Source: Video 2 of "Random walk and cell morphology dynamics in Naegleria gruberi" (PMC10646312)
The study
The authors film single Naegleria gruberi amoebae (strain NEG-M, untreated) moving without directional cues on uncoated glass in liquid growth medium at 30°C, and quantify their movement and changes in cell shape.

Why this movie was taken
It is part of the basic description of protrusions. Single panel, phase contrast, 40x objective, no fluorescent marker; in this method the cells' hyaline protrusions look dark. If this is S2, white circles mark protrusions the authors followed by hand from appearance to disappearance. An automated stage recentred the cell between images; the black areas at the frame edges probably come from repositioning the grey camera image to correct for stage movement. One image per second; the printed clock (min:s) runs from 00:00 to 04:14. Scale bar 20 µm.

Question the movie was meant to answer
Where on the cell do protrusions form, how do they change over time, and how long does each last?

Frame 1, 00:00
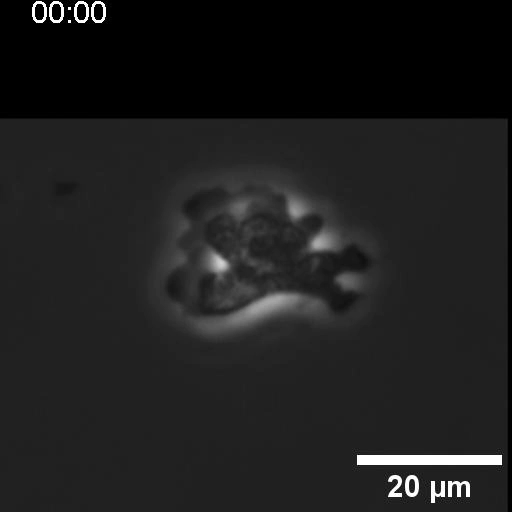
A single *Naegleria gruberi* amoeba crawls by pushing out hyaline protrusions, smooth outgrowths that keep the organelles behind them. Work on *Naegleria* shows that crawling cells lack cytoplasmic microtubules and that their broad, lamellar protrusions depend on Arp2/3-nucleated branched actin; on glass, cells also make rounded, actin-free blebs and can switch between the two (PMC12687775). *Naegleria* actin networks contract, with Myosin 2 bound to the cortex (PMC12139777), so contraction probably helps retract old protrusions and drive cytoplasm forward, while contact with the glass gives traction. With no directional cue, the cell must choose its own sites, so the movie asks where protrusions arise, how they change and how long each survives.

At this moment the cell has several protrusions out at once and no single obvious front. It spans nearly 30 µm, with a granular interior holding the organelles and rounded profiles that could be vacuoles. Smooth, dark lobes with few visible granules line much of one long side and the broad end, separated by clefts. The narrower opposite end forks into two dark arms, which could be competing protrusions or a retracting, still-attached rear. The other long side is smooth and concave, without protrusions, perhaps because its cortex is under tension. Protrusive activity is therefore unevenly distributed around the cell, but one frame cannot show which lobes are growing or which way it is moving.

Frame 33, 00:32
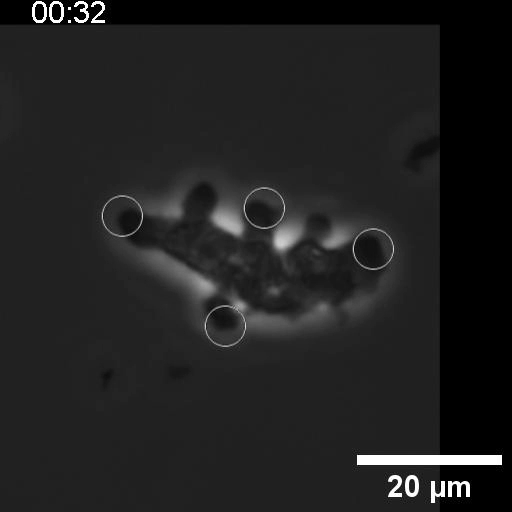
The amoeba advances about one cell length, roughly 30 µm in 32 s judged against debris on the glass, by continually replacing protrusions. It travels mainly toward the side already crowded with lobes at the start, so the smooth concave side trailed. The forked arms shrank to a ragged knob within 11 s, favouring a retracting rear.

Meanwhile, an arm near the broad end lengthened and granular cytoplasm filled it, but later only rough-edged stubs remained in that region, suggesting that it was withdrawn. Filling an arm therefore did not make it a lasting front. Local actin growth or pressure probably starts each lobe, while rear contraction pushes cytoplasm into some; which survive may depend on adhesion and competition.

The circles, present from 00:01, support the S2 match. The first marks a lobe that appears on the crowded side at 00:01, lengthens into an arm as it slides round the flank, and is absorbed by 00:18, a life of about 17 s. Another, circled on the leading side at 00:06, is carried rearward as the body turns and is now the single lobe on the trailing side. The cell stretches to about 36 µm, with dark lobes at both ends and three along the leading side. A protrusion's place on the cell can thus change from front to rear during its own lifetime.

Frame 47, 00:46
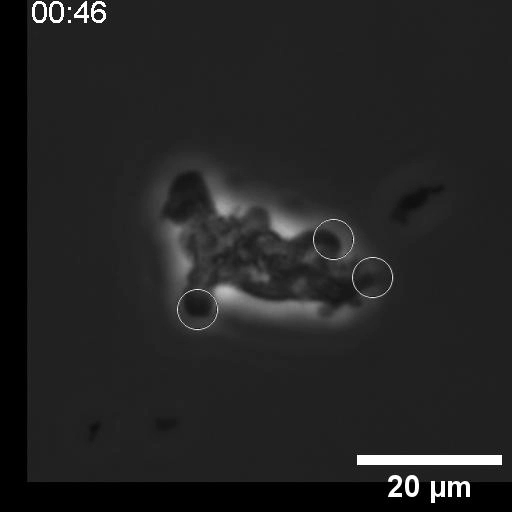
The amoeba keeps the same general heading, advancing about 8 µm in 14 s relative to debris on the glass, but changes which protrusions carry it forward. The lobe on the trailing side goes first, after 00:35, about 30 s after it was first circled. The middle leading lobe loses its dark tip and sinks into a low granular knob; its circle, present since 00:23, ends at 00:45. The leading lobe beside it fills with granular cytoplasm, then renews a dark hyaline cap after 00:41 and broadens into the largest protrusion. Filling can therefore precede regrowth as well as withdrawal, probably when actin assembly restarts at the tip.

One end pseudopod turns toward the rear but keeps its dark tip. The lobe near the opposite end lengthens to nearly 10 µm and bends outward until about 00:40, then shortens to a dark-tipped knob by 00:46, newly circled since 00:41. That end also loses its large hyaline pseudopod, which becomes ragged. The body shortens from about 36 to 28 µm, perhaps through actomyosin contraction.

Pale internal areas become prominent around 00:37–00:41, then fade. They could be vacuoles or locally thinned cytoplasm; phase contrast cannot separate these, so their fading does not establish vacuole discharge.

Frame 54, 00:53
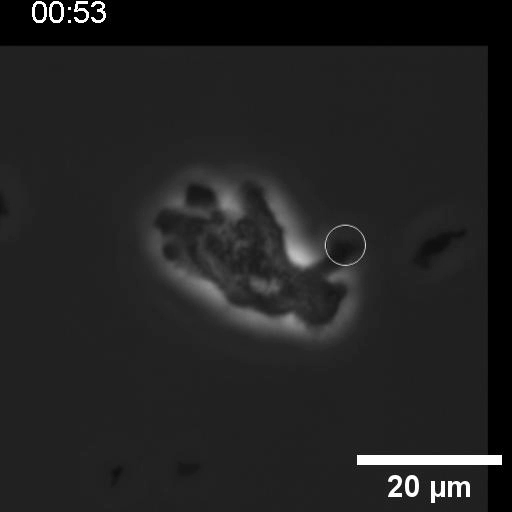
The amoeba moves on by restarting protrusion at a failed site while withdrawing an arm pointing backward, advancing roughly 7 µm in 7 s relative to debris. The low knob on the leading side regains a dark hyaline cap by 00:47 and its tip moves forward about 10 µm, with granular cytoplasm following. Losing the cap thus did not disable that patch of cortex; Arp2/3-driven actin assembly probably restarted there, though pressure-driven flow could help.

The largest leading protrusion splits into lobes, with a distinct dark one separating from about 00:51, perhaps as actin assembly breaks into competing patches. The circled leading lobe lengthens on a narrow neck. The rear-turned pseudopod stays dark until 00:48, then fades and merges into the body by 00:52, which fits a protrusion losing actin support and being pulled in by contraction.

The far end trades ragged stubs for a smooth dark lobe while being drawn forward over the glass, so dark, smooth cytoplasm alone does not mark an advancing front.

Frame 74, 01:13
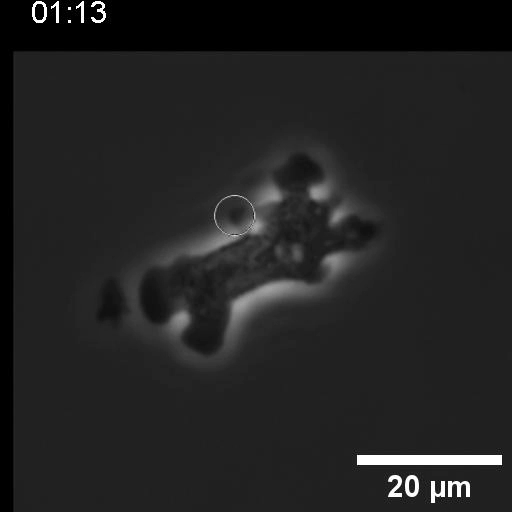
The amoeba turns by handing its front over to different protrusions, covering roughly 20 µm in 20 s relative to debris as its path bends toward the end that had split into lobes. There, separate lobes give way by 01:03 to one broad hyaline margin, which by 01:10 divides into two dark pseudopods. Actin assembly probably spread along this cortex, then broke into competing patches.

The restarted leading site does not fail again: it broadens, fills with granular cytoplasm and sprouts several lobes, becoming the cell's opposite end. Two active ends now stretch the cell to about 33 µm, probably pulling against each other through adhesion.

The circled lobe advances until about 00:56, then is dragged after the body and shrinks to a knob by 01:10, still dark at 01:06. Here withdrawal precedes loss of the dark hyaline region, consistent with contraction overcoming adhesion. A new circle marks a faint protrusion between the two ends, probably thin or lifted off the glass.

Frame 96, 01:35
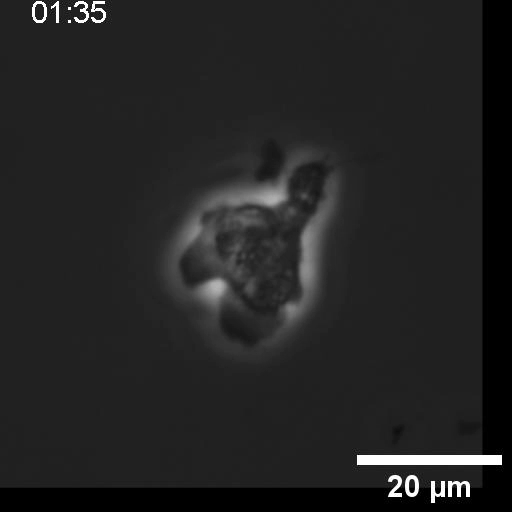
The amoeba resolves the contest between its two ends: the one with two dark pseudopods wins and the other becomes the tail, as the cell travels about 29 µm in 22 s relative to debris. It passes over or alongside that debris without visibly engulfing it.

Up to 01:20 the losing end stays forked behind a narrow waist. By 01:24 its arms are collapsing, and by 01:28 they form one ragged knob with fine bristles, probably retraction fibres. This timing suggests that contraction finally overcame adhesion. The circled protrusion darkens at its tip and extends slightly until 01:20. Its base then turns pale while the dark tip is hauled toward the collapsing tail, and it is absorbed after 01:25, a life of about 13 s. It goes down together with its neighbours, so its loss probably reflects the contraction of that whole end.

The two front pseudopods fuse into one broad hyaline margin by 01:17. It fragments into several small dark lobes by 01:31, then two larger pseudopods by 01:35, repeating the earlier spread-and-split pattern. Actin patches probably merge and compete, although the paler zone behind the lobes could also reflect pressure-driven, bleb-like expansion.

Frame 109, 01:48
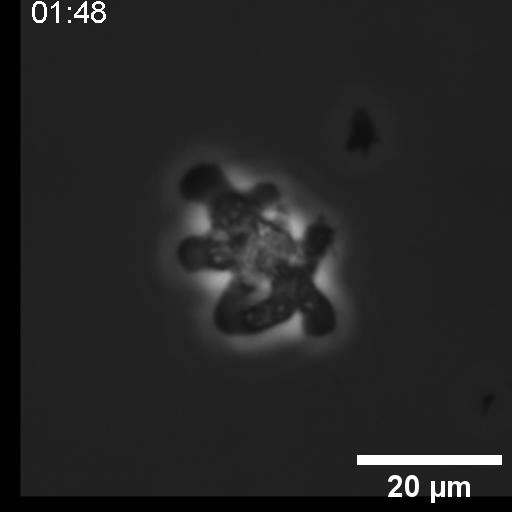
The amoeba keeps advancing, about 13 µm in 13 s relative to debris, but its front breaks up and no arm clearly dominates. One leading pseudopod spreads into a hyaline crescent by 01:42, its edge moving at roughly 1 µm/s. The crescent splits into lobes by 01:44, and granular cytoplasm then moves up behind them. This third spread-and-split cycle fits actin assembly travelling along the cortex and then breaking into patches. The pale band behind the crescent leaves a bleb-like contribution possible.

The other leading pseudopod splits by 01:37. One daughter fills with granules and lengthens early, holds until about 01:44, then draws back a few micrometres. Its smaller sister grows instead, filling and bending until it meets the body by 01:48. Such a late reversal suggests that early size does not decide survival.

The tail knob shrinks and is dragged about 16 µm, still bristled, probably by contraction. It resists less than the arms, perhaps because it is weakly attached.

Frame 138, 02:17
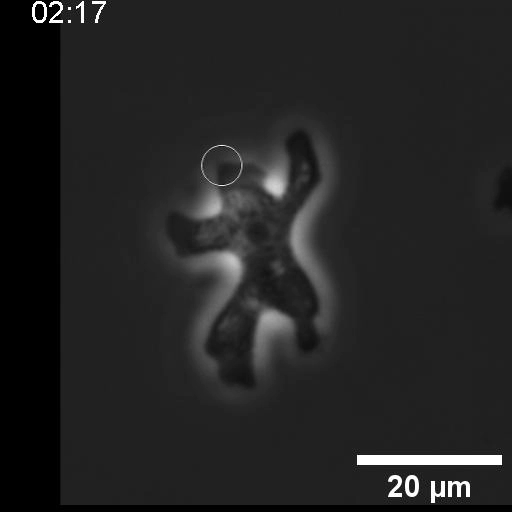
The amoeba turns a former front pseudopod into its tail. The late-growing sister arm straightens, swings rearward and keeps extending its tip over the glass, stretching the cell to about 41 µm by 02:07 while the old bristled knob merges into its base. Body advance, roughly 20 µm overall relative to debris, nearly stalls from 02:02 to 02:07, suggesting adhesion and competing protrusions hold it. The arm then withdraws at nearly 2 µm/s and the body moves on, probably as contraction overcomes adhesion. Vigorous growth therefore did not secure its place as a front.

On the leading side, a faint hyaline sheet at 01:53 becomes separate lobes by 01:58, another spread-and-split cycle. Other arms fill with granules and lengthen, leaving four arms separated by smooth concave cortex. The circled protrusion darkens and widens, surviving at least 11 s since 02:06.

The persistent dark central body is probably the nucleolus. A round, bright area about 4 µm across at the base of the retracting arm dims after 02:12, but a grey outline of similar size is still there at 02:14. It fades without shrinking, so a change in cell thickness or focus is more likely than contractile-vacuole discharge.

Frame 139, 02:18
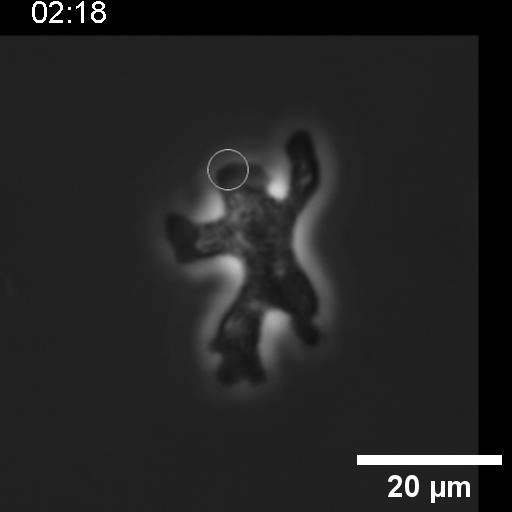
The amoeba spends this second strengthening several competing protrusions at once, without withdrawing any arm completely. The side arm widens its dark hyaline cap by about 1 µm, and the granular cytoplasm behind it now ends at a sharper boundary. Actin probably spreads sideways along the tip cortex faster than organelles can follow; a brief pressure-driven expansion is also possible. The neighbouring circled protrusion darkens and rounds into a clearer lobe, consistent with it thickening or settling closer to the glass.

At the opposite end, the broad arm's blunt tip becomes two dark stubs separated by a notch, with a second notch along its flank. This could be another split into competing actin patches, or the ragged edge left as contraction pulls between adhesions. One second cannot decide which, and the reference debris is out of view, so growth cannot be separated from whole-cell movement.

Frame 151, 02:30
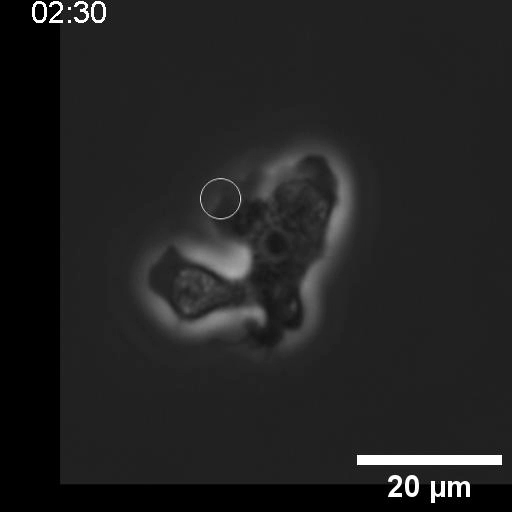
The amoeba resolves its many-armed state into two competing ends while retracting most of the rest. The side arm grows from about 8 to 14 µm. Granular cytoplasm fills it almost to the tip by 02:26, then the tip widens and regains a dark hyaline cap by 02:30, again suggesting that actin assembly restarts after filling. The opposing arm broadens sharply after 02:24 as granular cytoplasm enters behind its own cap. A neck about 4 µm wide now joins the side arm to the body.

At the blunt end, one stub from the notched tip lengthens into a dark, curved arm by 02:22, favouring a true split. Within about 6 s after 02:24 it shortens to a bristled knob, probably as contraction overcomes adhesion.

The slender lobe between the circled protrusion and the opposing arm collapses by 02:26. The circled protrusion is still dark then but becomes faint and blurred by 02:30, though its circle remains, about 24 s after it was first marked. It may be withdrawing or merely lifted off the glass; this frame alone cannot separate them.

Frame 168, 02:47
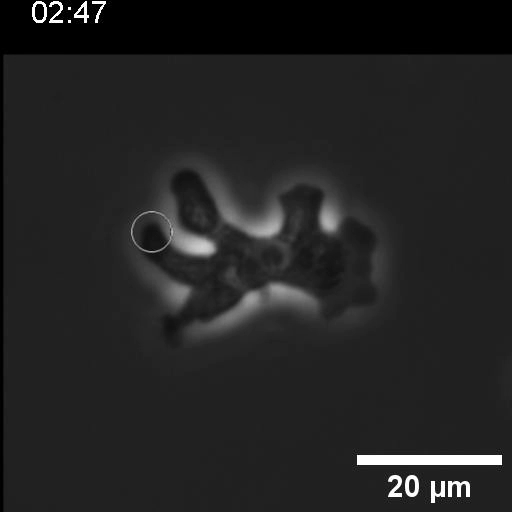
The amoeba turns the recently refilled side arm into a tail while the opposing end becomes a broad front, so its renewed hyaline cap did not secure it. From 02:36 the arm narrows and roughens, shows bristles by 02:41, and then tapers to a dark point, probably as contraction pulls against remaining adhesions. The opposing end spreads a hyaline margin by 02:38; by 02:44 it forms a separate arm beside a wide sheet that then breaks into lobes, repeating the spread-and-split cycle.

The circled protrusion recovers from its faint state: it darkens from 02:33 and lengthens. By 02:42–02:43 granules have filled it and its dark cap has thinned away, while a new dark lobe rises on its flank; from 02:44 the circle marks that lobe instead. It is thus about 41 s old at 02:47 only if the branch counts as the same protrusion, and about 38 s at the handover otherwise. An arm can evidently outlive its own tip by renewing protrusion from its side.

A new lobe beside the opposing arm, dark by 02:33, grows to about 9 µm and fills by 02:47. Meanwhile, a knob on the opposite flank, visible by 02:36, nearly disappears by 02:47 without visible granules, perhaps because protrusion stopped before cytoplasm could enter.

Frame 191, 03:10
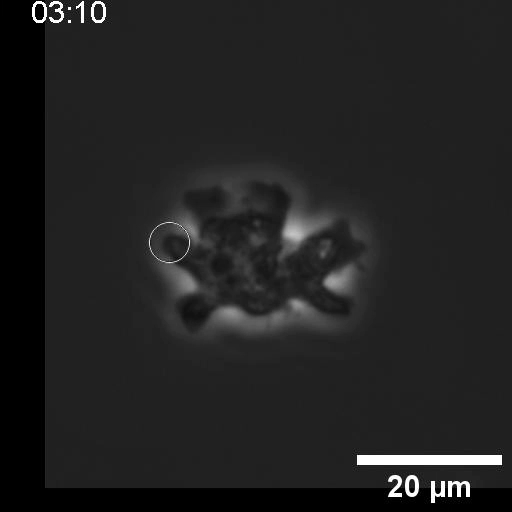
The amoeba abandons its broad front and turns roughly sideways, moving about 12 µm in 11 s after 02:55 relative to debris. Its old rear collapses first: the circled protrusion shrinks to a dark knob by 02:51 and is absorbed by 02:55, about 48 s after it was first marked if its side branch counts as the same protrusion. The granule-filled arm beside it and the old tail follow.

The broad front splits by 02:51. One part spreads a hyaline crescent at 02:55, with granules held behind a sharp boundary, and then breaks into lobes by 03:02. The other becomes an arm about 12 µm long. From 02:58 to 03:01 its tip stays almost fixed on the glass, shifting only about 1 µm, while the arm thins and loses its granules as the body turns away. It then snaps back about 5 µm within one second and is a trailing knob by 03:03. A held tip followed by such a jump fits adhesion resisting contraction until it fails. The cell's span falls from about 33 to 25 µm by 03:04.

New hyaline cortex along the flank now leads, a margin continuous by 03:08 and divided into two lobes by 03:10. Spreading and splitting can thus relocate the front, by actin assembly or blebbing shifting along the cortex. One former-front arm is ragged, suggesting withdrawal, while a lobe circled since 03:05 and a dark rear lobe still compete.

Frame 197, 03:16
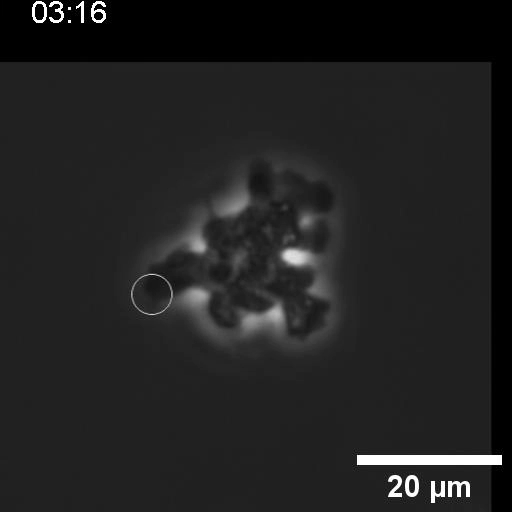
The amoeba shifts its leading cortex along one flank while withdrawing the ragged former-front arm, as predicted. One leading lobe spreads into a hyaline sheet at 03:11, with a pale band behind it, then divides into two rounded lobes by 03:13. By 03:16 the lobe nearer the former front has broadened again, and a further dark lobe lies beside it along the flank. Actin assembly probably travels along the cortex and breaks into patches, though pressure could help lift the sheet. The sister leading lobe fills with granules by 03:12, then roughens and sinks into a bristled knob.

The ragged arm draws in about 7 µm, probably by contraction, while its smaller neighbour swings rearward and roughens.

The circled lobe roughly doubles to 10 µm, granules following its dark tip, making it a rival to the main front. A pale, rounded profile at its base from 03:12 to 03:14 could be a vacuole or merely a fold. The dark rear lobe fills without lengthening. No debris is in clear view, so net travel is uncertain.

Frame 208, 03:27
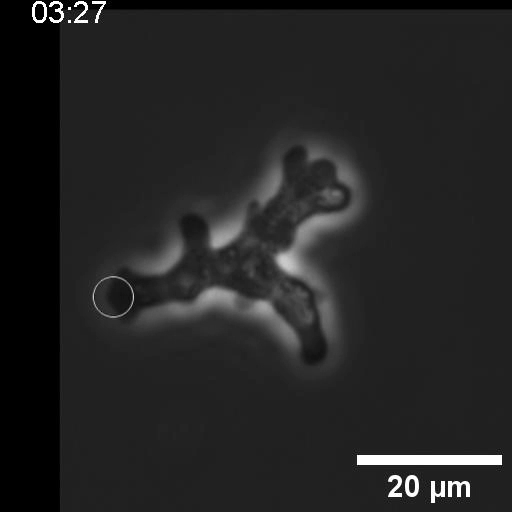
The amoeba trades its crowded, lobed outline for three competing arms, its span growing from about 28 to 36 µm as smaller lobes shrink into the body and smooth, concave cortex forms between the arms. This probably puts the cortex under tension, but without debris net travel cannot be judged.

A ragged arm that seemed committed to retraction reverses. Still bristled at 03:20, it gains a tapered dark tip by 03:23 and then lengthens with a smooth hyaline cap. Bristles therefore do not guarantee withdrawal; actin assembly probably restarted there.

The leading-flank lobe lengthens by 03:22. A side bud appears behind its tip at 03:23, becomes a dark finger by 03:25 and fills with granules by 03:27, so branches can arise on an arm's flank as well as by tip splitting. The slender neighbouring lobe dwindles to a stub, apparently without filling.

The circled arm keeps its cap, now about 22 s after it was first marked, and its own side branch persists and widens. Pale patches behind two caps could be vacuoles or organelle-poor cytoplasm.

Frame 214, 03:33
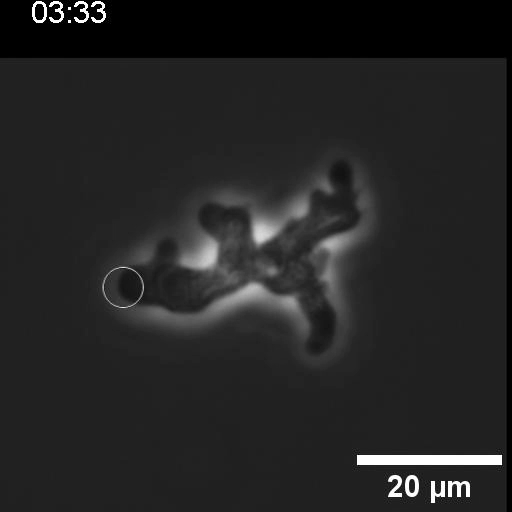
The amoeba shifts its activity toward the end bearing the circled arm, probably because contraction in the other two arms pushes cytoplasm across the narrow body. The side branch on the circled arm lengthens from about 6 to 8 µm by 03:29. Its tip then swells at 03:31 into a lopsided hyaline head, granules rise into it at 03:32, and two lobes separate by 03:33. A side branch can therefore repeat the spread-and-split cycle, probably as actin assembly widens and then divides, with pressure aiding the swelling.

The circled arm also thickens, from about 4 to 6 µm, and a sister lobe separates behind its tip. Followed continuously since 03:05, it has now lasted about 28 s.

The arm that recovered from raggedness lengthens until 03:30, then shortens to about 10 µm despite its smooth dark tip, so its recovery was temporary. The remaining arm narrows and roughens, leaving one dark knob by 03:33, either newly extended or still attached as its neighbours withdraw. Its rounded pale patch deforms into a streak without obvious discharge.

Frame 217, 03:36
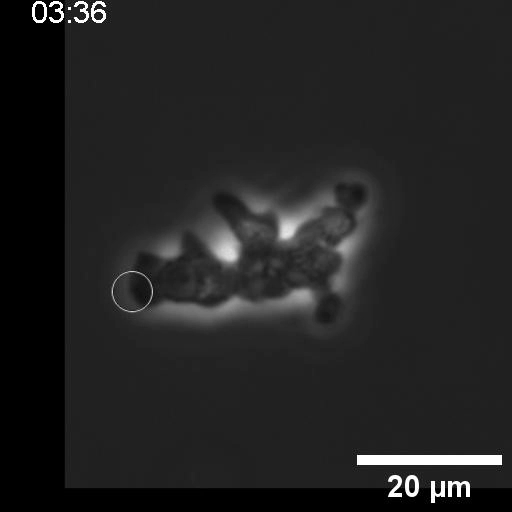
The amoeba redistributes cytoplasm into its narrow body as its rear arms shrink, widening the waist from about 6 to 8 µm. A faint bulge appears on the smooth concave side by 03:34, then darkens, and granular cytoplasm fills it until it merges with the body by 03:36. Its rapid appearance suggests a pressure-driven bleb, although actin growth remains possible; concave cortex can therefore protrude.

The recovered arm shortens from about 10 to 5 µm, leaving a dark knob on a thin neck. The other rear arm's knob also stays dark on a neck and becomes notched. Both dark tips probably resist withdrawal through remaining adhesion.

On the side branch, one daughter lobe lengthens to about 6 µm while its sister dwindles to a low shoulder, another split resolved unequally. The circled arm keeps its dark tip, now about 31 s after it was first marked. Its sister lobe tapers as a new dark lobe emerges nearer the tip. Without debris, net travel remains uncertain.

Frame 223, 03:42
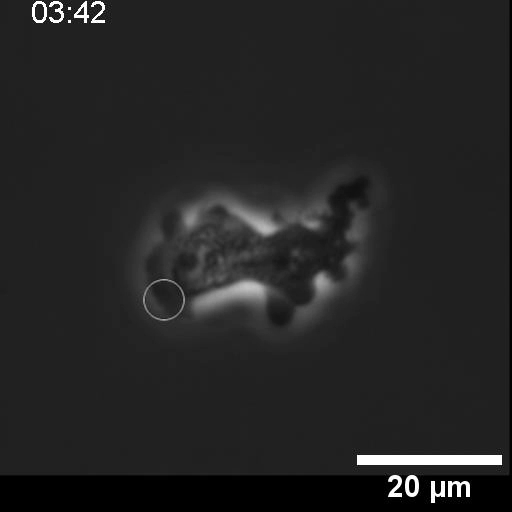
The amoeba polarises again: cytoplasm gathers behind the circled end while the other arms collapse. The side branch that won its recent split loses its finger first, leaving a small dark knob by 03:39 and only a speck by 03:42. The rear arm narrows into a crooked, bristled tail, and the necked knob beside it shrinks into the ragged rear. Contraction there probably drives flow forward, and the front body widens from about 7 to 11 µm, absorbing the neighbouring lobe as it fills.

At the front, the circled tip and its sister become joined by a faint hyaline margin by 03:40, which carries three dark lobes by 03:42, with granules held back behind a paler band. This repeats the spread-and-split pattern. The circled protrusion has now been followed for about 37 s.

Smooth cortex near the rear pushes out a dark lobe within one second at 03:39, and it divides into two by 03:42. That speed suggests pressure-driven expansion, perhaps followed by actin assembly. A rear under contraction can therefore still start a rival front.

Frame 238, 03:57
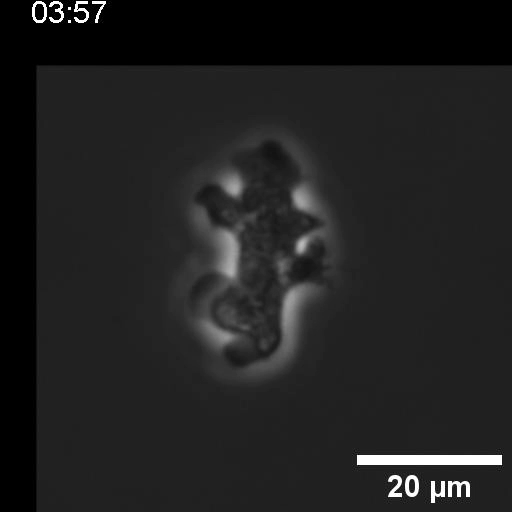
The amoeba loses its single front and rebuilds its axis almost at right angles to the old one, with protrusions now at two opposite ends. Hyaline cortex spreads along the flank from the old front, forming a crescent by 03:47. By 03:54 this has divided into a dark central cap, a round side lobe and a tapering point; granules then fill the cap and side lobe. This is another spread-and-split cycle, probably through travelling actin assembly.

The tail collapses into a bristled knob by 03:50, absorbing the rear lobe that appeared at 03:39, so that rival front failed within about 11 s. Contraction there probably supplies cytoplasm to both new ends.

The circled tip looks faint until 03:50, then darkens, and its circle ends after 03:56. Followed since 03:05, it lasted about 52 s, yet a dark lobe bends from that arm, perhaps a successor. The neighbouring arm fills by 03:54, then lifts a new hyaline crescent beyond a sharp granular boundary. An old cortex holding organelles back after blebbing would explain that, as the actin arcs left behind *Naegleria* blebs do elsewhere (PMC12687775), but so would actin-rich growth.

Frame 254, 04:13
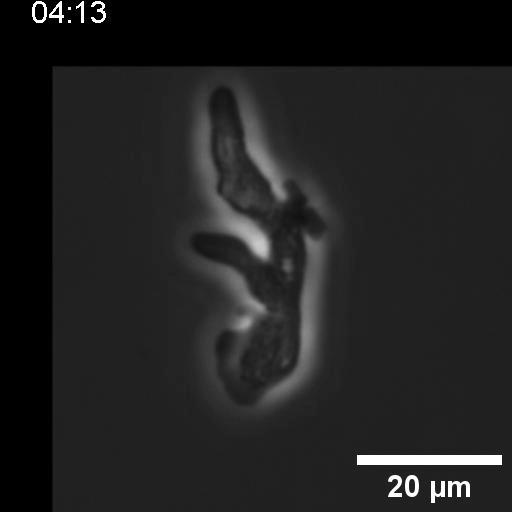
The amoeba replaces its newly rebuilt axis with three protrusive fronts, stretching from about 31 to 44 µm, its longest span so far. The old bristled tail is absorbed by 04:05, leaving smooth flank. The dark central cap forks and narrows, while the tapering point bends outward and lengthens before both collapse by 04:13 into a dark knot, probably a new tail. Contraction there may push cytoplasm into the round side lobe, which grows from about 6 to 18 µm: it broadens and fills with granules by 04:08, then extends a hyaline tip from one corner at roughly 1 µm/s.

The neighbouring crescent fills by 04:00 and forks by 04:05. One corner becomes a slender dark finger while the other sinks back, another unequal split. The bending lobe at the far end fills and divides, then a hyaline crescent spreads there by 04:13, granules held behind a pale boundary; actin assembly or blebbing could produce it. A small pale vesicle persists near the straight flank without visible discharge.

